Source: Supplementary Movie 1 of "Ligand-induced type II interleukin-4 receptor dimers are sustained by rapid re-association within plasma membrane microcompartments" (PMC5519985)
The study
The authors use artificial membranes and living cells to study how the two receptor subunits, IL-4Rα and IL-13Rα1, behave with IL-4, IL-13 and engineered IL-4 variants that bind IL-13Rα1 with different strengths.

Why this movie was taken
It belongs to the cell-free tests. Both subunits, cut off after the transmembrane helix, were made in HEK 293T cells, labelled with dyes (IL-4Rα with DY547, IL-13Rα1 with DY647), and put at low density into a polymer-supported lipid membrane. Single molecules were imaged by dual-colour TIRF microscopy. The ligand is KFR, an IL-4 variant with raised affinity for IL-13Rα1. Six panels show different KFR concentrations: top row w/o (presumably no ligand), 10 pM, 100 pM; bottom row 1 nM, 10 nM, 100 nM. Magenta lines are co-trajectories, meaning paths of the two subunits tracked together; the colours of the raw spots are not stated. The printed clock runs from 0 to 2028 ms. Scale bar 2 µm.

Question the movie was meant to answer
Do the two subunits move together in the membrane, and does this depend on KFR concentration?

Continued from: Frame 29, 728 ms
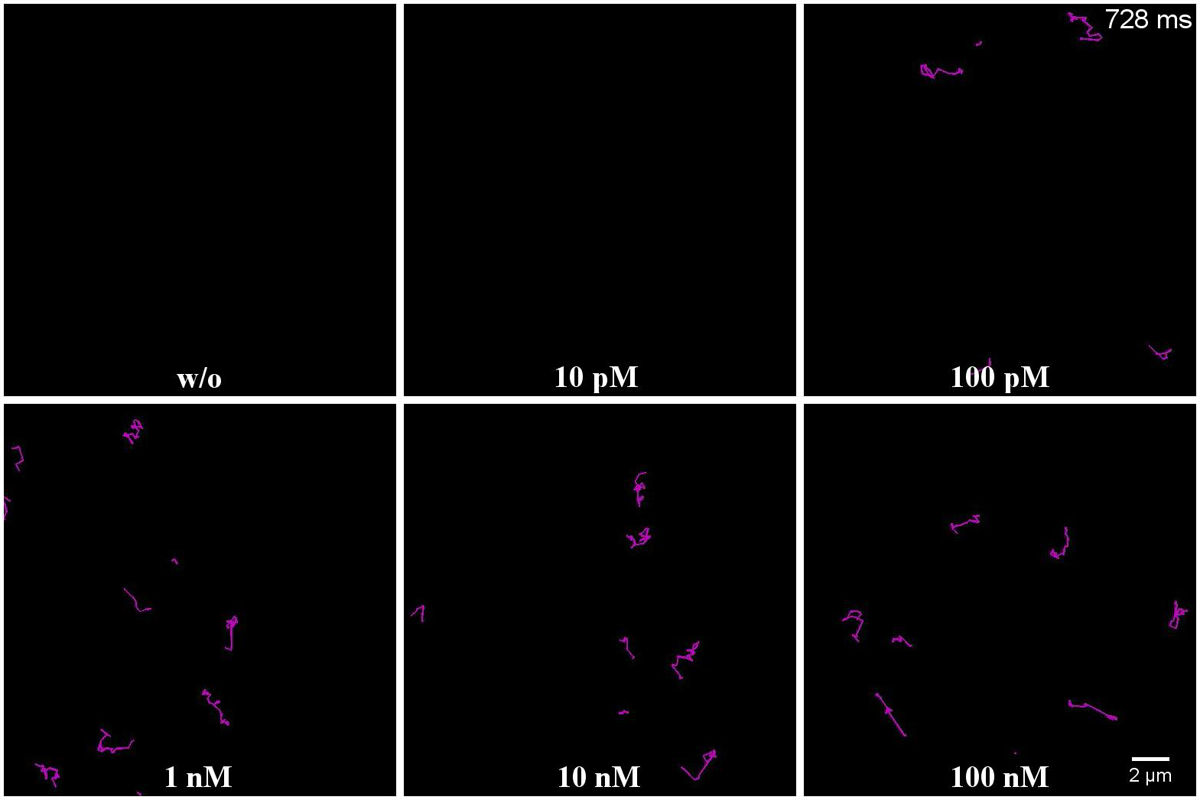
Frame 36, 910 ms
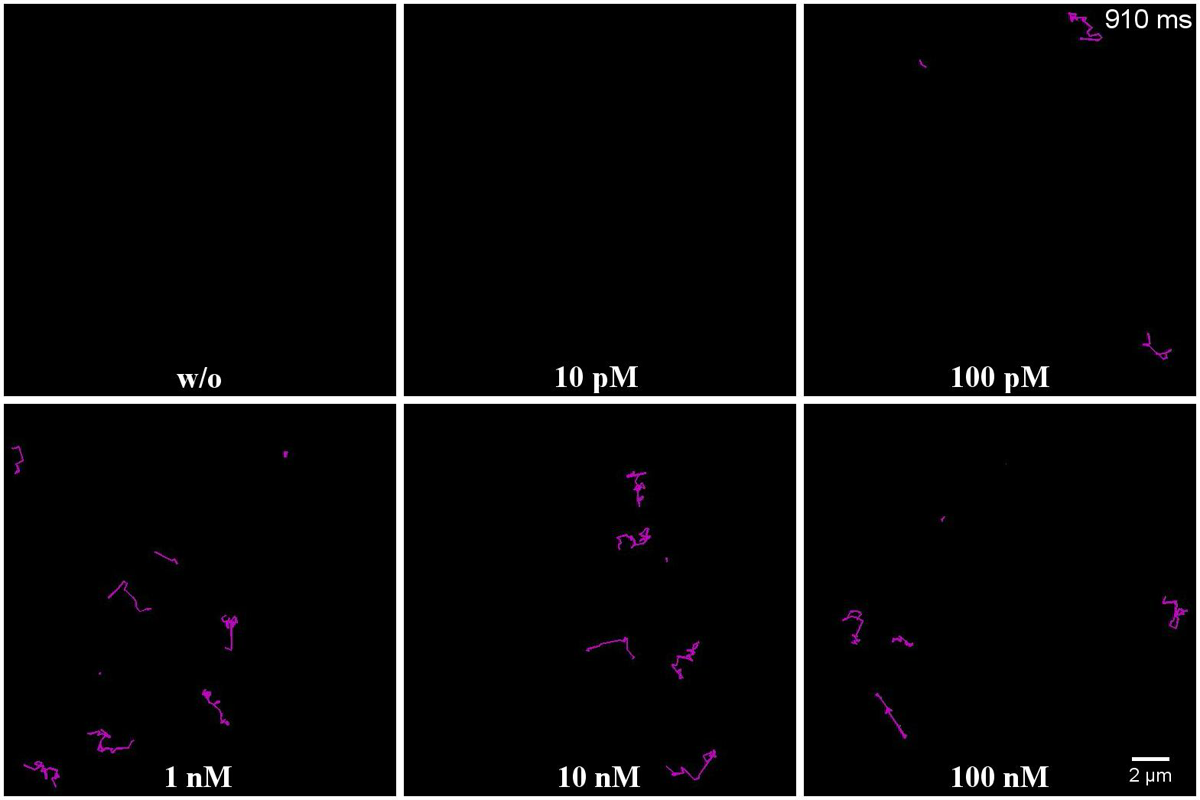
KFR-bridged pairs still diffuse together at 100 pM and above, but 100 nM now takes the kind of loss seen earlier at 10 nM. All seven of its paths last to 858 ms; one is gone by 884 ms and two more by 910 ms. Such a rapid cluster could still be chance, and it does not require excess KFR to split pairs, since 10 nM lost pairs similarly at a tenth of the dose.

Handover between tracks explains some of it. At 100 nM a short path starts about half a micrometre from one of the doomed paths just before that path disappears. At 100 pM a new path begins at the end of a long one as it stops. Interrupted tracking of an intact pair is simplest, though rapid re-pairing would look alike.

Five of seven paths survive at 10 nM, one lengthening by about 2 µm, and about seven of nine at 1 nM. Some paths barely grow, from slow pairs or missed detections. Without KFR and at 10 pM, no co-movement appears.

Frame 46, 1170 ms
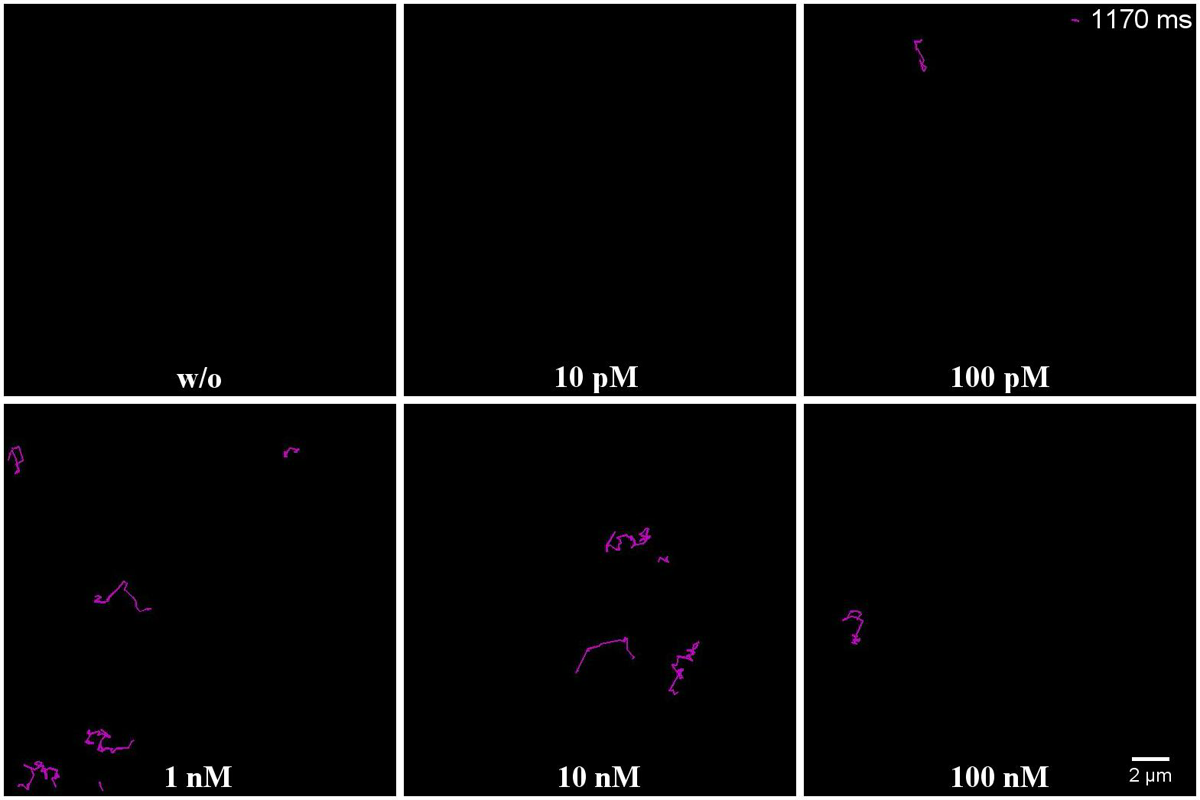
The observable pool of KFR-bridged pairs shrinks in every panel from 100 pM upward, while the survivors still diffuse as joined units. Most losses come early: between 910 and 962 ms, 100 nM loses three paths and the other three panels two each, one at 1 nM being only a faint point. Afterwards, all four 10 nM pairs persist and lengthen.

Only one path remains at 100 nM, against four at 10 nM and six at 1 nM, one of them new at the field edge. Excess KFR splitting pairs could give this order, but if binding was at equilibrium the deficit should have been there from the start, when all three panels had similar numbers. Cumulative bleaching probably dominates, since losing either dye ends a co-trajectory, though dissociation remains possible.

At 100 pM, a formerly tiny path grows to about 1.7 µm, too sustained for a passing encounter. A short path starts beside a long one that stopped, again suggesting handover. Without KFR and at 10 pM, no pairing appears.

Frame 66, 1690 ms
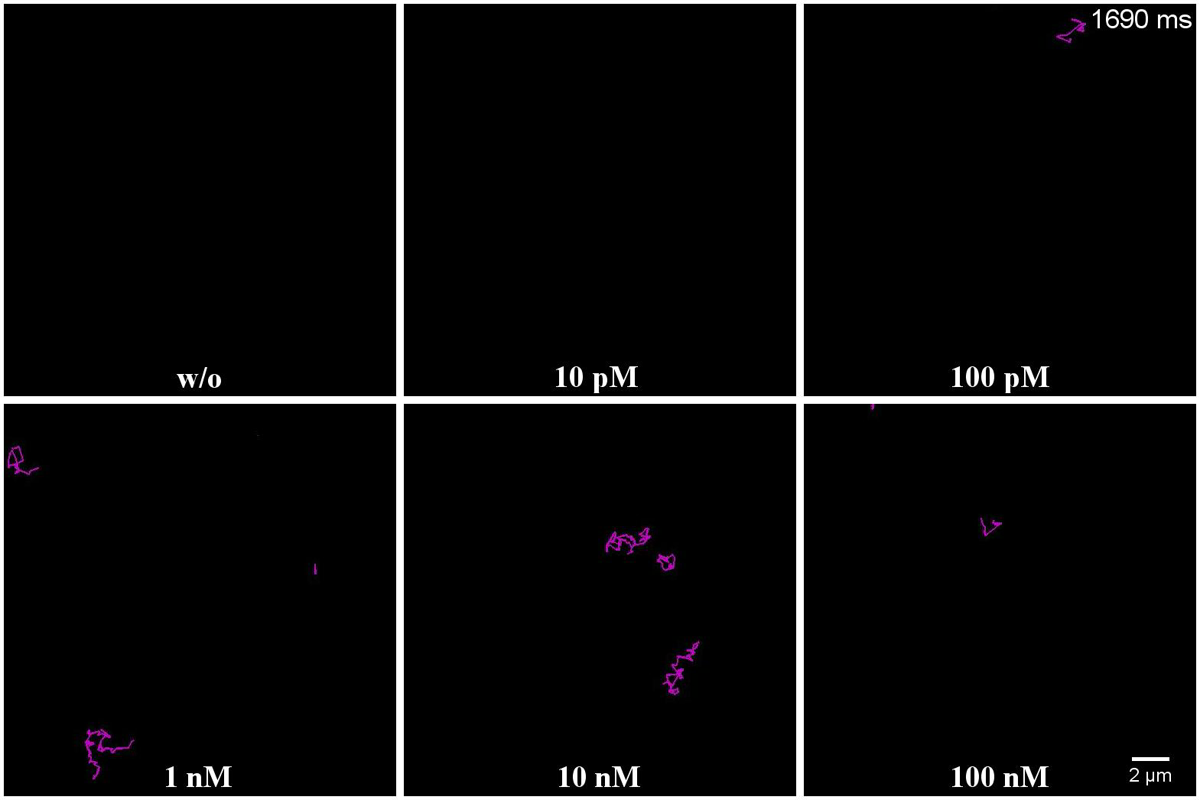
KFR-bridged pairs still move jointly from 100 pM upward, and 100 nM gains a sustained one. Its last earlier path disappears between 1352 and 1430 ms, but a path that starts by 1274 ms well inside the field persists and spreads over a little more than 1 µm. It did not diffuse in across the edge, so it is either new pairing or renewed detection, and it weakens any case for excess KFR abolishing pairing. Another short path at the edge stays in view but adds no steps, so it says little about continued pairing.

At 10 nM, three of four pairs last all 520 ms, retracing small areas of about 1–3 µm. A random walk often crosses its own track, and their visible new steps are only slightly shorter than usual, so no special drag from the polymer support is needed; compact paths are also easier to track, so survivors may not represent all pairs. The fourth ends by 1274 ms. A brief path appears at that moment, but about 3 µm from where the pair stopped, so it is more likely a separate contact than the same pair re-detected.

Losses continue at 1 nM, where only two of six paths persist. At 100 pM one of two does, while other contacts there prove fleeting. Without KFR and at 10 pM, no pairing appears.

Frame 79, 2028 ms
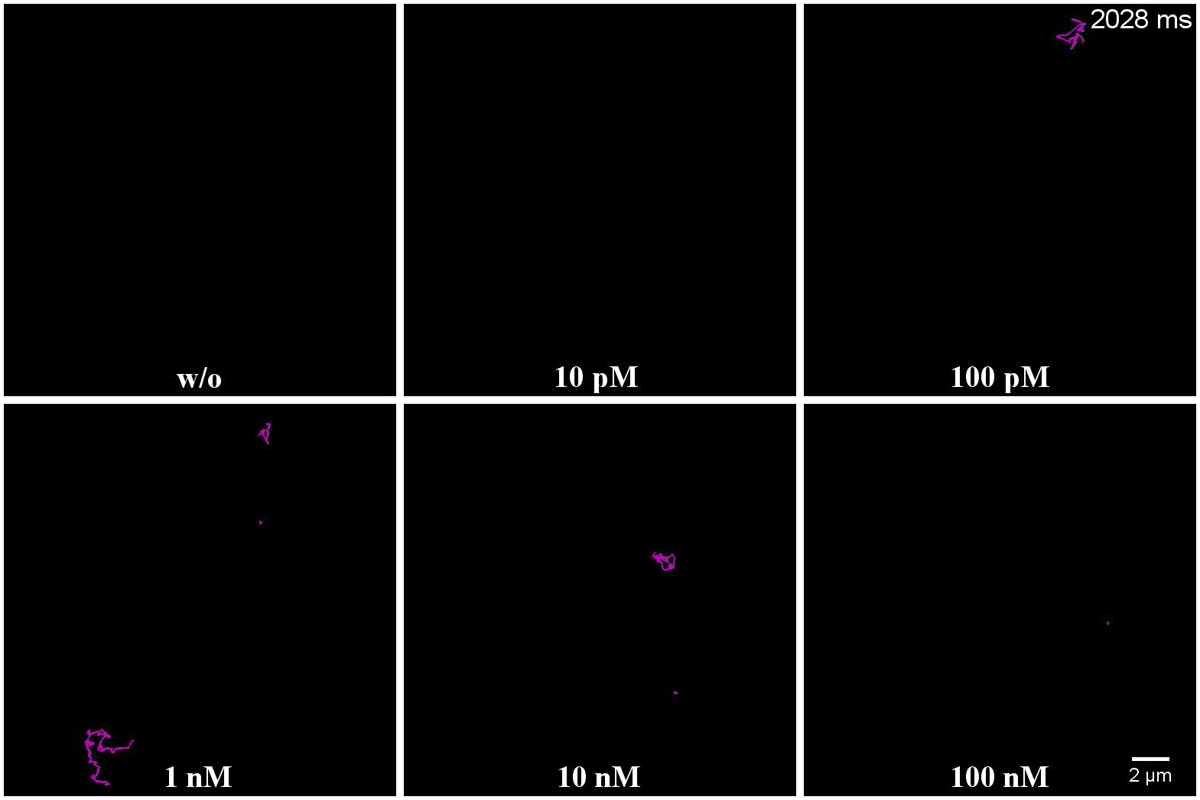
KFR-bridged pairs are now down to a few survivors, and their order no longer tracks dose. The 100 pM pair still lengthens and 1 nM keeps two paths, while 10 nM holds one long path and 100 nM only a faint point. As KFR was presumably constant, cumulative bleaching and tracking loss remain the likeliest causes, though some unbinding cannot be excluded.

At 10 nM, one of the three long paths is gone by 1794 ms. Another pair moves jointly until 2002 ms and loses its path by 2028 ms, but a tiny new one lies almost at its end, so that pair may well be intact. At 1 nM, a faint point at 1690 ms grows into a path about 1 µm across, so detectable pairing continues to appear. The sustained 100 nM path adds only small steps before vanishing by 1950 ms. Even so it lasted about 700 ms, several times longer than any contact without KFR or at 10 pM, so it probably was a real pair.

No pairing appears without KFR or at 10 pM. Overall, KFR seems to drive joint movement from about 100 pM, more strongly at nanomolar doses, without clear disruption by excess.

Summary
IL-4Rα and IL-13Rα1 diffuse in the membrane, and KFR probably holds them together by binding both. From other work, IL-4 binds IL-4Rα first and the complex then captures IL-13Rα1 [PMC1479839]. With no kinases, cytoskeleton or endocytosis here, lasting joint movement reflects mainly ligand bridging.

By 104 ms, about five joint paths had formed at 100 pM and roughly fifteen to twenty at each nanomolar dose, so many pairs probably existed before recording. Without KFR and at 10 pM, joint movement was rare and brief: four contacts each, none longer than about 130 ms, and none after 546 ms.

At 100 pM and above, pairs followed bent, random-walk paths, many for hundreds of milliseconds. Some paths stood still for 100–350 ms and then moved again, probably because the pair was missed and found again, so a path's duration is an upper limit on continuous detection. Pairs were progressively lost: each nanomolar panel held about 8–11 paths at 650 ms and only one to three paths or points at 2028 ms. Bleaching and tracking loss probably dominate, though unbinding may contribute. Some endings with a new path alongside look like interrupted tracking.

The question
Yes, the subunits move together, and this depends on KFR. The 286 ms frame shows it best: no joint paths without KFR or at 10 pM, about six or seven at 100 pM, and roughly 11–18 at 1–100 nM. The 650 ms frame keeps this order, with none, none, five and about 8–11. The three nanomolar doses are not reliably separable. This range fits the affinity of IL-4 for IL-4Rα, about 0.1–0.2 nM [PMC1479839]: if KFR keeps it, 10 pM would occupy under a tenth of IL-4Rα, 100 pM a third to a half, and 1 nM already most of it.

The movie answers the question clearly for presence versus absence of pairing, but only partly for dose dependence. It shows one small field per dose, without total receptor numbers, so density differences could contribute. The 2028 ms frame should not be used to rank doses, because few pairs remain trackable.

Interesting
1. Excess KFR does not clearly break pairs: early counts at 100 nM resemble those at 1 nM. KFR on IL-4Rα may recruit IL-13Rα1 before separate KFR molecules can occupy it. Confidence is moderate. Titrate into the micromolar range, normalising pairs to both receptor densities.

2. Dose seems to change pair number more than pair lifetime. Paths lasting at least 260 ms number about 8 at 100 pM and 14–19 at each nanomolar dose, yet their median duration is similar throughout, about 650–730 ms. The bridged complex may be equally stable once formed. Confidence is low to moderate, because bleaching and bridged detection gaps hide true lifetimes and numbers are small. Vary laser power, and chase with unlabelled IL-13Rα1.

3. Some pairs retrace small areas while others travel 2 µm or more. Visible new steps in the compact paths are only slightly shorter, about 0.2 µm against 0.25 µm overall, and retracing hides some movement, so chance probably produces much of this spread. Drag on the polymer support remains possible. Confidence is low. Compare step lengths with unpaired subunits and a covalently linked dimer, on different supports.

